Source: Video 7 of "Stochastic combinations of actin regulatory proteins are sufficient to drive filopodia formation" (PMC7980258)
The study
The authors examine how actin regulators work together in filopodia, using Drosophila embryos and a cell-free system. In the cell-free system, frog (Xenopus laevis) egg extract is placed on a supported lipid bilayer containing phosphatidylinositol (4,5)-bisphosphate, where actin bundles called filopodia-like structures (FLSs) form. There are no cells, and no membrane surrounds the bundle shafts.

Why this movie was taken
To follow FLS length at high time resolution. Actin is shown in greyscale by a GFP-utrophin calponin homology domain probe, used instead of labelled actin to avoid bleaching. No perturbation is mentioned. Single panel: a side view from spinning disk confocal z-stacks; the bilayer is presumably at the bottom, though it is not labelled. Stacks were taken every 10 s (120 frames). The printed clock runs from 0.00 to 19.75, apparently in decimal minutes. The caption says 20–30 min, which does not match this span, so time since the start of the assay is uncertain. Scale bar 10 µm.

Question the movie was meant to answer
How does the length of individual FLSs behave over time?

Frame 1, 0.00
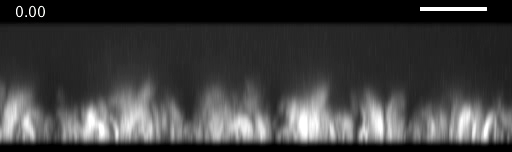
Egg extract is building actin bundles on a PI(4,5)P2 membrane, and by the first frame a dense stand of FLSs is already established, so the movie catches assembly well underway. From earlier work on this system, the lipid recruits adaptors such as Toca-1 and SNX9, which act with GTP-bound Cdc42 to switch on N-WASP and the Arp2/3 complex. Elongation factors, including Ena/VASP proteins and formins, then gather in the membrane complex, and fascin bundles the filaments. That complex corresponds to a filopodium's tip, so monomers add next to the bilayer and older actin is pushed into the extract. Length should therefore reflect insertion at the membrane minus loss from the shaft, with no enclosing membrane to resist growth.

The utrophin probe reports filamentous actin and cannot separate new filaments from old. Signal is strongest near the presumed bilayer and fades toward the free ends, probably because fewer filaments reach that far, though axial blur and overlapping shafts also soften the ends. Bundles already differ in length, from about 4 to 9 µm, and some lean or curve, as unsupported shafts might. One frame cannot show whether short bundles are young, slow, stalled or shrinking; following individual FLSs will test this.

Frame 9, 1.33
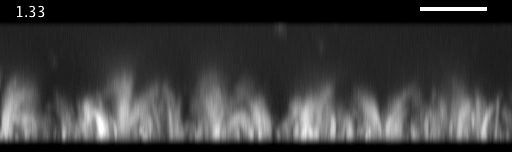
Individual FLSs are behaving differently on the same membrane: some lengthen while neighbours hold steady or tilt. The tall group left of centre extends from roughly 8.5 to 11 µm in 1.33 min, a net gain of nearly 2 µm/min. The next tall group to its right also gains about 2 µm, whereas the bundles right of centre barely change height. All share one extract, so the difference probably lies in each bundle's own membrane complex or in its shaft turnover, rather than in the general actin supply.

Beside the fastest grower, a shaft leans progressively away, opening a gap between them, and another pair farther right splays into a V. Tilting lowers a free end without any actin loss, so height alone can understate length. Several bright bases also dim, which could mean thinner bundles, shafts spreading apart or probe bleaching. No bundle clearly shortens by disassembly yet.

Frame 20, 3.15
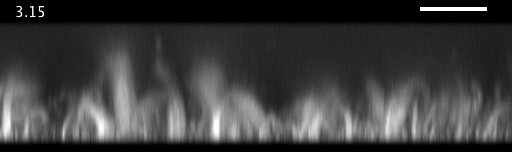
Growth continues but is still uneven: the tallest group left of centre adds about 3 µm, reaching roughly 14 µm. At about 1.7 µm/min, that is near its earlier rate, so its membrane complex has probably kept inserting actin without a pause. The next tall group gains only about 1–1.5 µm, though its base brightens into a compact spot, perhaps because filaments there are denser or shafts have drawn together.

The leaning shaft beside the tallest group sinks into a dim plateau about 7 µm high. Its right-hand neighbour instead leans toward the tall group and extends a thin strand from the top of a bright multi-shaft bundle, climbing from about 9 to 12 µm, nearly as fast as the tall group. A faint fragment drifting through the extract passes just above its tip and briefly makes the strand look about 15 µm long and kinked. So thin a strand, well above the rest of its bundle, suggests that only a few filaments reach that far.

In the V-shaped pair, the left arm dims, including its base, yet stands straighter and gains height, while its partner stays bright. Filaments are probably being lost or spreading apart without the bundle shortening, so thickness and length can change separately. Actin near the base of the cluster right of centre also thins.

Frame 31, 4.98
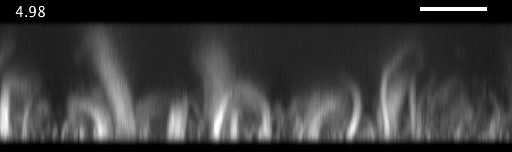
Elongation has spread to bundles right of centre that had seemed quiet, so their membrane complexes have probably kept or regained assembly capacity. One short shaft there rises from about 5 to 8 µm while bowing outward, and the V's surviving right-hand partner climbs from roughly 9 to 14 µm, its bright edge becoming a slender, S-curved shaft. Actin inserted at the base while the upper end is dragged or entangled could buckle a flexible bundle this way, though straightening also adds height.

The tallest group tilts and now reaches the top of the imaged volume, making its length at least 17 µm; further growth there cannot be read. The next tall group adds about 3 µm, faster than before.

The thin strand keeps rising to nearly 14 µm while it dims, then at about 4.2–4.5 min parts from the bundle below it. Its far end is left as a faint fragment near 13.5 µm that vanishes within about 0.3 min, above a bright stump of 6–7 µm. A break low on the strand with the end still aloft fits severing of a thin, older stretch better than subunit loss from the tip or toppling, though the strand could also have left the imaged volume. The V's left arm fades away too, so its earlier rise did not mark a stable bundle.

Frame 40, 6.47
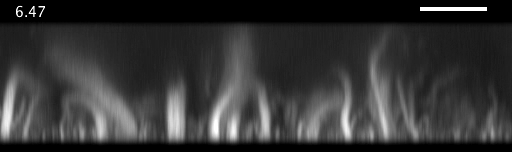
Growth and bending are now clearly separate processes. The tallest group steadily swings from about 15–20° off vertical to roughly 45°, so its free end drops back into the imaged volume at about 13 µm height. Measured along the shaft it is still about 18–19 µm, so this is tilting rather than shortening. Its upper part is dim and broad, perhaps a loosely packed group of shafts too flexible to stand, or one pushed by flow in the extract.

The bright stump grows straight upward from about 6 to 8.5 µm. Whatever removed the strand above it, its membrane complex can still insert actin. The next tall group gains at least 3 µm and reaches the volume's top, at about 2 µm/min. Shafts from neighbouring bases now converge into it, perhaps crosslinked together, though projection overlap could look the same.

The short bundle right of centre reverses its bow while gaining about 1.5 µm, as expected of a flexible shaft anchored only at its base.

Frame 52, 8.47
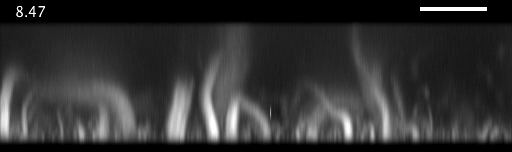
Bundle collapse and steady growth now go on side by side. The tallest group folds over progressively, its upper part lying almost parallel to the membrane about 8 µm up. Along its arched path it is still roughly 20 µm long, so its actin has bent rather than been lost. The short bundle right of centre also kinks near its base yet keeps its length, about 11 µm. Most long upper ends drift the same way, perhaps in a slow extract flow, but the stump leans the other way, so flow cannot explain everything.

The bright shaft just right of the stump peels away from the dim plume and shows its own end, so its convergence with neighbouring shafts was probably projection overlap. Its path lengthens from about 11 to 14 µm, roughly 1.6 µm/min, so its membrane complex has probably kept inserting actin. The small central bundle beside it also lengthens by about 2 µm.

The stump does not simply stall: it drops by about 1.5 µm until 7.5–7.8 min, then regains that height within a minute. Its base stays equally bright, so assembly there probably continued while tilting or loss of the longest filaments lowered its top. Thin strands at the far right break into fragments and fade, by disassembly or by drifting away.

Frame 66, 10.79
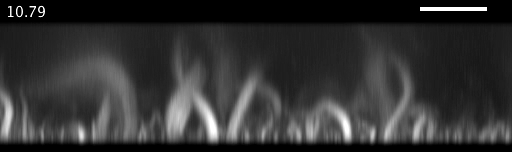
Collapse and growth still run together. The small central bundle lengthens steadily by about 4 µm along its shaft, to 11–12 µm, roughly 1.7 µm/min, while tilting; its membrane complex has probably kept inserting actin without a pause. The curved shaft beside its lower neighbour fades while bowing outward, its lower part dimming most.

The folded tall group's crest climbs about 3–4 µm, although its distal part stays bent over and dims. Insertion at the base could lift the arch this way, though elastic unbending could too.

The bright shaft left of the plume bends toward the stump and crosses it in projection. Before the crossing its path is still lengthening at about 2 µm/min; afterwards the overlap makes both its end and the stump's uncertain. The stump's base starts to lose signal from about 10 min, while the bright shaft's base next to it does not, so fewer filaments are probably being made under the stump.

Farther right, another bright shaft separates from a dim plume and shows its own end at about 14 µm, so the earlier combined height hid at least two structures. The short bundle right of centre becomes a smooth hoop; its thin distal strand disappears, by disassembly or by moving out of view.

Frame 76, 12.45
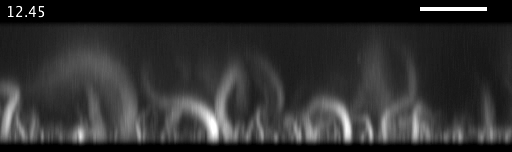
Bundle loss, persistence and growth now happen side by side on one membrane. The stump, which earlier regrew after losing its upper strand, goes from its base upward: the base dims to about a third of its former signal by 12.1 min while the upper shaft still stands near 11 µm, and then, from about 11.8 min, that shaft drops and vanishes within roughly 0.3–0.5 min. The neighbouring bright shaft's base stays bright, so bleaching cannot explain this. Assembly at the stump's membrane complex has probably stopped, leaving a thin root that gives way, although movement out of the imaged depth could contribute.

The bright shaft crossing it sags to about 6 µm but keeps a traced path of roughly 16–17 µm, so it bends without clear shortening. The small central bundle buckles near its base and gains at least 1 µm; a faint hook at its end may be extra length or an overlapping shaft.

The curved shaft to its right rises 3–4 µm, but the part joining it to the membrane fades as it does so. Its rise may therefore be that of a shaft losing its anchor rather than of one growing.

At the far right, where thin strands had faded, a straight bundle climbs from about 4.5 to 8 µm, nearly 2 µm/min. Its membrane complex is probably actively inserting actin, so the extract still supports rapid elongation.

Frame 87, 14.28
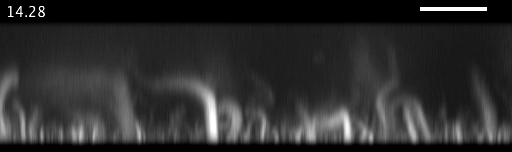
The clearest case yet of growth from the membrane is the bright arched shaft: its crest rises steadily from about 5.5 to 9 µm, roughly 2 µm/min, as a bright upright segment lengthens beneath the bend. Newly inserted actin is probably carrying the older curve upward, though some unbending may contribute. Right of the hoop, the S-shaped shaft beside the dim plume does the same thing, its sharp bend climbing from about 5 to 8 µm.

The arched shaft's neighbour, the small central bundle, folds as its upper shaft sinks, dims and passes behind the bright one, leaving a hoop about 5–6 µm high. Buckling clearly contributes, but overlap hides whether actin is lost. The curved shaft farther right is now an unanchored arc: its lower end lies several µm above the membrane carpet and retreats upward as the whole arc dims, so it has probably come off its base. The tall group's crest falls 2–3 µm into a flat, dim arch, so its earlier rise need not have been growth. The hoop right of centre sharpens into a kink and sinks about 2 µm.

At the far right, a faint hooked strand appears beyond the bundle's end near 12 µm and is gone within about 0.8 min, probably moving through view. The bundle itself keeps lengthening steadily, from about 8 to 10.5 µm, roughly 1.5 µm/min.

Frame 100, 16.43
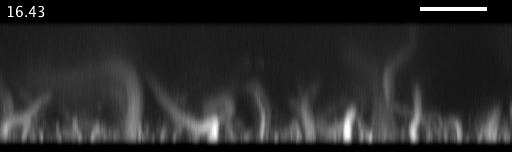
Long bundles are now failing by hinging near the membrane, while their bases keep extruding actin. The bright arched shaft, about 9 µm at its crest, topples over roughly a minute until its lower part lies close to the bilayer. Its traced path stays near 17 µm, so most of its actin is retained. From about 15.8 min a bright upright segment lengthens under the new kink by roughly 1 µm in 0.7 min, so its membrane complex has probably continued inserting filaments. In the S-shaped shaft beside the dim plume the bend climbs on, from about 8 to 11 µm, but the shaft beneath it dims.

The small central bundle swings back into view with its upper shaft intact, so its sinking was bending rather than actin loss, then curls over and dims. To its right, the unanchored arc shrinks to a faint drifting patch. A different shaft, rooted close to where that arc once stood, rises from about 5 to 9 µm, approaching 2 µm/min; it may mark renewed assembly at the same place.

Right of centre, the kinked hoop's side arm sags and fades, leaving a 5–6 µm upright stump, probably by severing or disassembly of older actin. The far-right bundle falls from about 11 to 6 µm in roughly a minute, too abruptly to exclude collapse or movement out of view.

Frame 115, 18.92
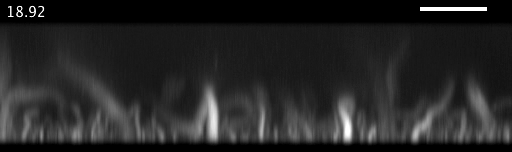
Insertion at the membrane keeps lifting the kink in the bright arched shaft: its new upright segment lengthens steadily from about 4.5 to 8 µm, roughly 1.4 µm/min, supporting the earlier reading of continued assembly. The older arm slumps: its near part hangs from the rising crest as a side limb, while its far part fades, probably through disassembly or severing, though drifting out of view remains possible. The same FLS can therefore lose old actin while adding new. The S-shaped shaft beside the plume does the opposite: its bend stays near 11 µm as the whole shaft dims, so assembly there has probably stalled.

The tall group's arch climbs another 2–3 µm until about 18.1 min, perhaps also lifted from below, then hinges near its base and leans to roughly 45°. About 16 µm of shaft stays visible, but the faint arm beyond its crest is lost. The shaft to the right of the S-shaped one also swings over and zigzags, gaining perhaps 2 µm along its path at nearly unchanged height. The stump left of that plume gains about 1.5 µm.

At the far right, a bundle reaches about 8 µm within half a minute, too fast for growth alone, then climbs more gradually to about 10–11 µm. If it is the one that fell, that fall was probably tilting rather than disassembly.

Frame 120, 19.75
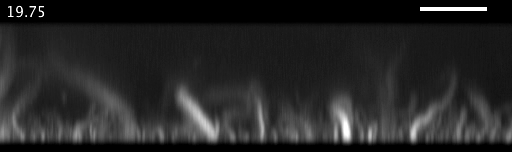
The bright arched shaft's base gives way again while its membrane complex probably keeps inserting actin. The upright segment leans slowly at first, then faster after about 19.3 min, ending roughly 35–40° off vertical. Its height barely changes, yet along the shaft it lengthens from about 8 to 9.5 µm, close to its earlier rate. It stays nearly straight, so it is pivoting near the bilayer. The side limb left by its old arm persists until about 19.4 min before fading or passing behind the shaft.

At the far left, a faint arch rises by 3–4 µm, about twice the usual growth rate, so unbending or swinging must contribute. The tall group bows lower without clear shortening. The zigzag shaft gains about 1 µm, while the far-right bundle sags and dims, through tilting, actin loss or both.

The movie ends without a common length: individual FLSs still grow, stall or collapse independently in the shared extract, with growth best read along the shaft.

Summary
Egg extract assembles FLSs on a PI(4,5)P2 bilayer. In earlier work, membrane complexes containing N-WASP, Arp2/3 and elongation factors insert actin there, pushing older, fascin-bundled actin into the extract. The utrophin probe shows F-actin but not its age.

At 0.00 a dense stand about 4–9 µm tall already exists. By 4.98 some FLSs have outgrown their neighbours: one reaches the top of the imaged volume (at least 17 µm), while a thin, still-rising strand breaks away above a stump. From about 6.5 min, long shafts lean, arch and fold, often without clear shortening along their path, while others keep growing. The regrown stump loses actin at its base from about 10 min, then its upper shaft collapses by 12.1. Another shaft loses its connection to the membrane and fades as a drifting arc (12.45–16.43). From 12.45 to 14.28 an upright segment extends beneath one bright bend. That shaft topples, then raises a second segment from about 4.5 to 8 µm by 18.92, while the far part of its older arm fades. At 19.75 the new segment leans but is still lengthening. Growth therefore continues at some membrane sites and stops at others, while unsupported shafts bend and older actin is sometimes lost.

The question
The movie answers this partly. Individual FLSs do not approach a common length together: they grow, stall or collapse independently in one extract. Growing bundles gain about 1.4–2 µm/min, as in the tall group (0.00–3.15), the bright shaft beside the plume (6.47–8.47) and that same shaft once arched (12.45–14.28, 16.43–18.92). Others stall, such as the S-shaped shaft whose bend stops near 11 µm after about 16.1 min, and some bundles or distal parts disappear (4.98, 12.45). Steady shortening from a free end is never clear. The frames at 10.79, 14.28 and 19.75 show why height misleads, since bent shafts can lower without losing actin. Side projection, overlap and the limited imaged height prevent reliable length distributions or shrinkage rates.

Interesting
1. Kinks rise as straight actin lengthens below them, in the bright arched shaft (12.45–14.28, 16.43–18.92) and in the S-shaped shaft (12.45–16.1). They may act as natural marks of insertion at the membrane. I am fairly confident, though unbending may contribute. Photobleaching a stripe should show it moving outward at the same speed.

2. Loss can come at either end. An older arm fades while its base grows (16.43–18.92), and a stump regrows after its strand breaks off (4.98–6.47). The same stump later thins at its base for about two minutes before its upper shaft falls (10–12.1), while a neighbouring base stays bright. Distal loss may be independent of assembly, perhaps through cofilin severing of aged actin, whereas basal thinning may mean the membrane complex has switched off. Confidence is moderate for the separation and low for cofilin, because structures can leave view. Wider 3D imaging with labelled tip-complex proteins, and cofilin depletion and add-back, would test this.

3. The dense initial stand gives way to fewer prominent shafts above a short carpet (0.00 versus 10.79 and 19.75). Bundles may merge or compete for actin or regulators; shaft spreading could also contribute. Average signal falls by about a third, but the longest-lived bright base barely dims until the last minutes, so bleaching alone is unlikely. Confidence is low. Tracking every base from above with labelled regulators, while varying actin supply, would distinguish these possibilities.

